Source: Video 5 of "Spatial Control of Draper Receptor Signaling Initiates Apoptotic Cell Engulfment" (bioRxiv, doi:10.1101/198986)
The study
The authors use cultured Drosophila S2 cells to study how Draper, a receptor for dying cells, is switched on. Silica beads coated with a lipid bilayer stand in for dying cells.

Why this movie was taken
It tests a chimeric receptor in which Draper's extracellular part is replaced by FRB, keeping its transmembrane and intracellular parts. The beads (6.46 µm) carry FKBP instead of Draper's natural lipid ligand; rapamycin (1 µM, present here) links FRB to FKBP. The live S2 cell carries the receptor tagged with mCherry and the F-actin reporter Lifeact-eGFP; bead bilayers contain the lipid dye atto390. Colours are not stated, but are presumably red for receptor, green for F-actin and blue for beads. Single panel, spinning disk confocal; whether it is one slice or a projection is not stated. Beads and cells settled for 5 min before imaging. One frame every 5 min, clock in minutes, 0 to 45. Scale bar 5 µm.

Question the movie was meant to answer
What happens between the cell and the beads over time, and where are the receptor and F-actin?

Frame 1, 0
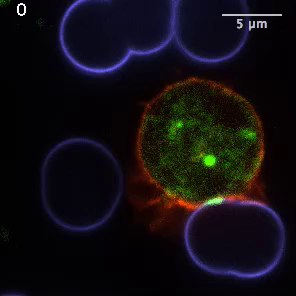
Draper is the receptor by which Drosophila phagocytes recognise dying cells, through phosphatidylserine exposed on the corpse and other ligands such as Pretaporter. In earlier work, ligand-bound Draper is phosphorylated on its cytoplasmic tail by the kinase Src42A and recruits the Syk-like kinase Shark [PMC8092387], and the signal drives actin remodelling that wraps membrane around the target. Here the natural recognition step is removed: rapamycin clamps receptor FRB to bead FKBP, so the experiment asks whether simply binding Draper's transmembrane and intracellular parts to a target surface is enough to trigger engulfment.

The S2 cell has already engaged one target, which is unsurprising after 5 min of settling. Its lower margin lies flat against a bilayer about 8 by 6.3 µm, wider than one bead. The outline has a shallow notch but no bilayer crossing it, so this is probably one twinned, peanut-shaped particle rather than two beads touching; the slightly oval target to the left may be another. Chimeric receptor lines the whole plasma membrane thinly but is stronger at and beside this contact, while F-actin forms a compact patch there about 2 µm long, suggesting early local signalling. Overlapping membranes could add to the receptor signal, so enrichment is provisional. Lifeact also marks a few bright internal spots of uncertain identity.

Receptor-bearing, actin-poor membrane sheets or spikes extend from the cell's lower flank toward the left target, which they have not clearly touched. No target is enclosed yet.

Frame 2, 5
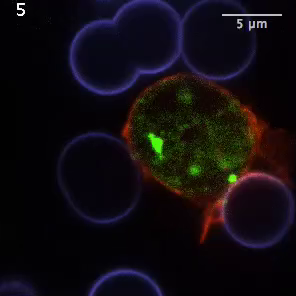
The cell is starting to build a phagocytic cup. Its lower flank has changed from a nearly flat contact to a concave surface that moulds round a single bead profile, and receptor-bearing membrane now follows nearly half of that outline, up from under a third of the target five minutes ago. This suggests that rapamycin-linked receptors are zippering the membrane onto FKBP. The receptor's match to the curved interface makes recruitment more convincing, though overlapping membrane sheets may still add signal. The wide outline seen earlier has gone: the twinned particle has probably tipped on end, although a different bead is possible.

F-actin has reorganised rather than spread: the contact patch is gone, leaving a compact spot at the cup and faint Lifeact along its lower side. A bright internal wedge away from this bead could be actin at another out-of-plane contact or an unrelated structure.

Receptor-rich protrusions flank the cup, one bridging to the bead. The cell now also abuts beads on its left and upper sides, without clear cups there, so contact alone has not yet produced wrapping. Engulfment remains incomplete.

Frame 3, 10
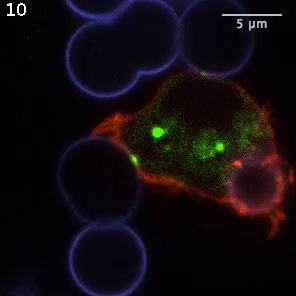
The cell appears to have pulled the cupped target into its own outline and wrapped it within 5 min: receptor-bearing membrane now surrounds the target in this plane, where it previously followed nearly half of the outline. Receptor there is about three times as strong as on free plasma membrane, which supports recruitment. Rapamycin-bound receptors probably kept zippering membrane forward while actin-driven protrusion advanced the rim. The target's cross-section is smaller and blurrier, about 4.3 µm across, so the slice now passes near a pole, and closure above and below is unproven. Receptor is uneven around it, with bright patches that could be clusters or folded cup margins, and protrusions persist on its outer side.

No strong F-actin ring marks this target. The compact Lifeact spot at its cup is gone, perhaps because actin disassembled there as wrapping advanced, though a spot deeper inside could be the same structure displaced.

The cell is also engaging the left target: receptor-rich ruffles reach over its shoulder and a new F-actin focus sits at the contact, suggesting a second cup is starting. Faint Lifeact also marks the upper bead contact.

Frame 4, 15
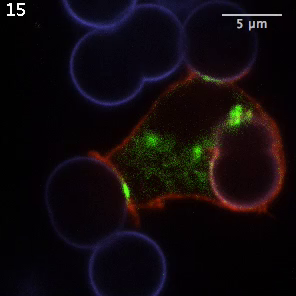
The cell now holds a two-lobed target in a single receptor-lined compartment or deep cup: the enclosed outline has become a figure of eight, with membrane following both lobes. The outline is only about 7.6 by 5.8 µm, too short for two beads side by side, and no bilayer separates the lobes, whereas beads that merely touch elsewhere keep a line between them. The target is therefore probably one twinned particle, likely the one engaged at clock 0, which has turned to bring both lobes into plane. The cell has accommodated its waist: receptor-bearing membrane follows the concave neck instead of stopping there. The cell's outer edge is smoother here, as expected if rims have met and protrusions retracted, but sealing out of plane remains unproven.

F-actin is concentrated in a clump at the inner end of the upper lobe, where receptor is weaker, perhaps where wrapping is still advancing. Only thinner Lifeact lines the lower lobe.

Meanwhile the cell keeps its other contacts active. Lifeact has lengthened along the left contact, where receptor still covers only about a quarter of the outline, and at the upper bead F-actin forms an arc with receptor spreading up both sides. Bead-bound receptor thus appears to be signalling locally at several sites at once.

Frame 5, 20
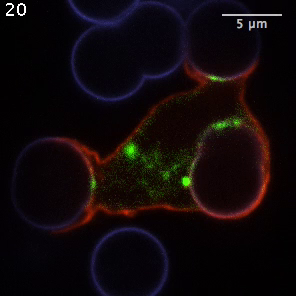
The cell is now advancing a second cup. Receptor-bearing membrane has spread over nearly half of the left target's outline, where it covered about a quarter five minutes ago, and it extends symmetric lips above and below. This target has shifted about 3 µm away from its lower neighbour, which barely moved, and the cell has stretched with it. The attachment therefore bears load, which FRB-FKBP links probably share with the lips. At the upper bead, receptor flanks have thickened while the cell below has narrowed into a neck.

At both cups Lifeact remains a small patch at the base, brighter than before at the upper one and weaker at the left, and the lips look actin-poor. Advance may therefore rely largely on receptor zippering, although thin or short-lived actin could escape detection.

The first compartment has lost its waist and is now egg-shaped, so the twinned particle inside has probably tilted relative to the focal plane; at 7.9 µm it is still longer than one bead. F-actin at its inner end has thinned from a clump to an arc, perhaps as wrapping there finishes, while a bright spot of uncertain identity abuts its side.

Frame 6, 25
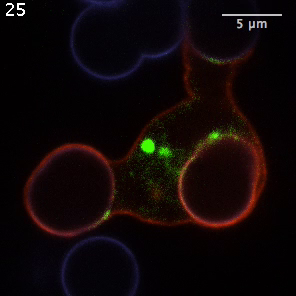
The cell has now wrapped its second target: receptor-bearing membrane surrounds the left target in this plane, where it covered nearly half five minutes ago. Each lip would have advanced about 5 µm, so at least 1 µm/min. The target has moved about 1.5 µm toward the cell body, consistent with inward pulling, but remains in a bulge joined by a broad neck. Its outline, about 7.5 by 6.8 µm, has been oversized and oval since clock 0, which suggests a twinned particle rather than an added second bead; closure out of plane is unproven. Lifeact has left the centre of the cup base for its lower corner, with no actin ring around the finished wrap.

Receptor is now stronger along the first compartment's cytoplasmic side, and a separate plasma membrane is visible outside it, strengthening the case for internalisation. F-actin at its inner end has shrunk further.

The upper cup has stalled. Its bead cluster has shifted about 1.5 µm away, stretching the cell's attachment into a longer neck, while Lifeact there has dimmed to under half. Load or competition for membrane and receptor may limit it.

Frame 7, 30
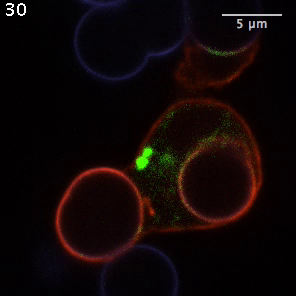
The cell is consolidating its wrapped targets while giving way at the upper cup. In this plane the upper neck is now interrupted: the cell body has a smooth, rounded margin, while a receptor-lined pouch stays on the bead. Tension may have thinned or severed the neck, but a bridge at another depth could remain, since faint receptor signal lies between them. Lifeact persists in the pouch as an arc against the bead, so actin organisation there outlasts the visible neck.

The left target has moved about 2.3 µm closer to the first compartment, consistent with contraction or released tension. Receptor around it is stronger, notably on its cytoplasmic side, where it has nearly doubled and where a short receptor-bearing tubule or fold now projects inward; it is still weak beside the free bead. Lifeact at the old cup base has faded. The target keeps its oval outline with a shallow dent, as a rigid twinned particle would. The free bead shifted about 3 µm alongside it, perhaps tethered to the wrap.

The first compartment now shows one nearly bead-sized profile, with a faint receptor crescent beyond it, so its twinned particle has probably tilted further.

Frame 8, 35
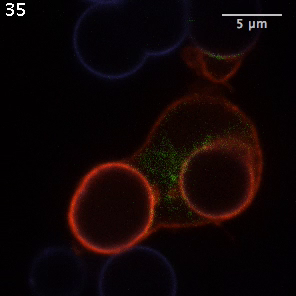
The cell is drawing its second target further in and completing the receptor coat around it. That target has moved about 1.2 µm toward the first compartment, about half the previous interval's advance. Receptor now lines even the side against the free bead, where it was weak at clock 30, so lateral recruitment or membrane spreading probably continued after wrapping. Its cytoplasmic side, where no overlying plasma membrane should add signal, has also strengthened, which supports real enrichment. Lifeact is only a thin trace there, so this late stage shows no strong actin ring, although Lifeact has by now dimmed cell-wide, probably by bleaching. The inward receptor fold now lies as a low thickening against the wrap, more like slack membrane settling than a lasting tubule. Closure out of plane is still unproven.

The upper attachment is being remodelled: its receptor-lined pouch has shrunk to a small wedge with folded edges, and its Lifeact arc has dimmed, yet the bead and cell margin are slightly closer, about 3 µm apart instead of 3.7. Hazy receptor between pouch and cell allows an out-of-plane bridge, so severing is not established.

The bright Lifeact spots have left this plane. They may have moved or disassembled, and their link to engulfment is unclear.

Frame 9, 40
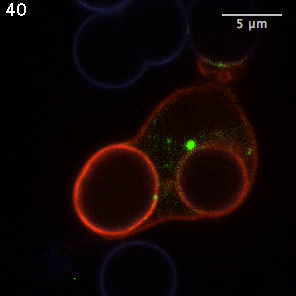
The cell is drawing its second target deeper into the body. It has moved about 1 µm closer to the first compartment and lost contact with the free bead, with no tether visible. The plasma membrane now passes farther beneath the target as a separate receptor-bearing layer, strengthening the case for internalisation. On the side facing away from the cell body, however, the wrap and plasma membrane cannot be told apart, and closure out of plane remains unproven. Receptor still coats the whole outline, while Lifeact shows only small foci on its cytoplasmic side. Late inward movement therefore occurs without a visible actin ring.

The upper attachment is shortening: the distance between bead and cell has roughly halved to 1.5 µm, with crumpled receptor membrane now nearly meeting the cell margin. The bead and cell moved toward each other, so a surviving out-of-plane bridge probably shortened, though chance drift is possible. Lifeact at that bead is again distinct, even as Lifeact fades elsewhere in the cell, so its dimming was not steady loss.

A bright Lifeact spot is back beside the first compartment, so earlier spots may simply have left focus.

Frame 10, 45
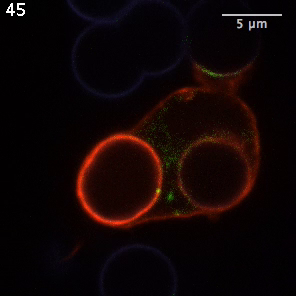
The cell has re-formed a visible bridge to the upper bead. Receptor-bearing membrane now spans from both flanks of that bead to the cell margin, and the gap has narrowed to about 1 µm. The apparent break at clock 30 was therefore probably a bridge out of plane, although renewed contact is possible. The bead cluster and the cell's targets each moved about 0.7 µm toward each other while the lower free bead barely moved, which favours pulling over stage drift. Lifeact has spread into a longer arc against the bead, suggesting renewed actin assembly at this stalled cup.

The two wrapped targets moved with the cell but hardly closer together, so inward transport has paused. Receptor stays strongest around the second target, and one small Lifeact focus remains on its wrap.

In this cell, rapamycin-linked Draper tails accompany wrapping with strong receptor coats and mostly local actin. Without a no-rapamycin control, the movie alone cannot show that binding is the trigger, and out-of-plane closure remains unproven.

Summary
Draper normally recognises dying cells and, in earlier work, signals through Src42A and Shark to actin [PMC8092387]. Here rapamycin links bead FKBP to an FRB receptor carrying Draper's transmembrane and intracellular parts, so receptor binding can zipper membrane over the target. At clock 0 the cell held a flat contact with a small F-actin patch. Receptor membrane covered nearly half the first profile at 5 and had surrounded it in this plane by 10; a figure-of-eight outline at 15, with no bilayer between its lobes, suggests one twinned particle. A second cup, started by 10, covered about a quarter of its target until 15, nearly half at 20 and all of the visible outline at 25. Between 25 and 45 the cell drew this target about 4.6 µm closer to the first, slowing to a stop, while its receptor coat strengthened. F-actin stayed mostly in local patches or arcs. A third cup stalled, its neck disappeared from this plane by 30, and a visible bridge returned at 45. Wrapping thus proceeded locally, target by target.

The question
The cell wraps and appears to internalise at least two FKBP-bearing targets (0–10 and 10–25), while a third remains partly covered. Receptor follows the advancing cup and then lines the whole visible interface (10, 25, 35). F-actin marks early contacts (0, 10), then patches or arcs at cup bases; little remains around completed wraps (35, 45), although Lifeact fades cell-wide, so its late absence is weak evidence. The movie shows the sequence and receptor location clearly in one cell, but answers the question only partly: closure out of plane is unproven, overlapping membranes may inflate receptor signal, and brief actin could fall between frames. Without no-rapamycin or tail-deleted controls, it cannot establish that the bound Draper tail causes engulfment.

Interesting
1. The second target's receptor coat keeps brightening after wrapping, about 2.6-fold from 25 to 45, including on its cytoplasmic side, while free plasma membrane changes little. FKBP may keep trapping receptor supplied through a still-open neck. In worms the related receptor CED-1 is recycled off internalised phagosomes [PMC3656144]; no such loss is seen here. The first coat dims by about a third, but its profile shrinks below bead width, so focus probably explains that. Confidence is high for the rise, low for its cause. Photobleaching receptor on the wrap or outside it, with a surface-accessibility test, would show whether supply continues.

2. The left cup loses its base F-actin as wrapping finishes (20–30), while the stalled upper cup keeps an arc to 45, so bleaching alone cannot explain the difference. In macrophages, blocking PI3K leaves actin at the base of abortive cups on large targets [PMC4634337]. Persistent actin could therefore cause the stall or merely accompany it; load from the bead cluster, or shared membrane and receptor, could also block progress. Single free or anchored beads with PI3K and phosphotyrosine reporters would separate these.

3. The second target moves inward with no visible F-actin ring. Cortical contraction, relaxing membrane tension or microtubule motors could move it. Confidence is high for movement, low for mechanism. Faster volumetric imaging with myosin II and microtubule markers, plus acute inhibition after wrapping, would discriminate.

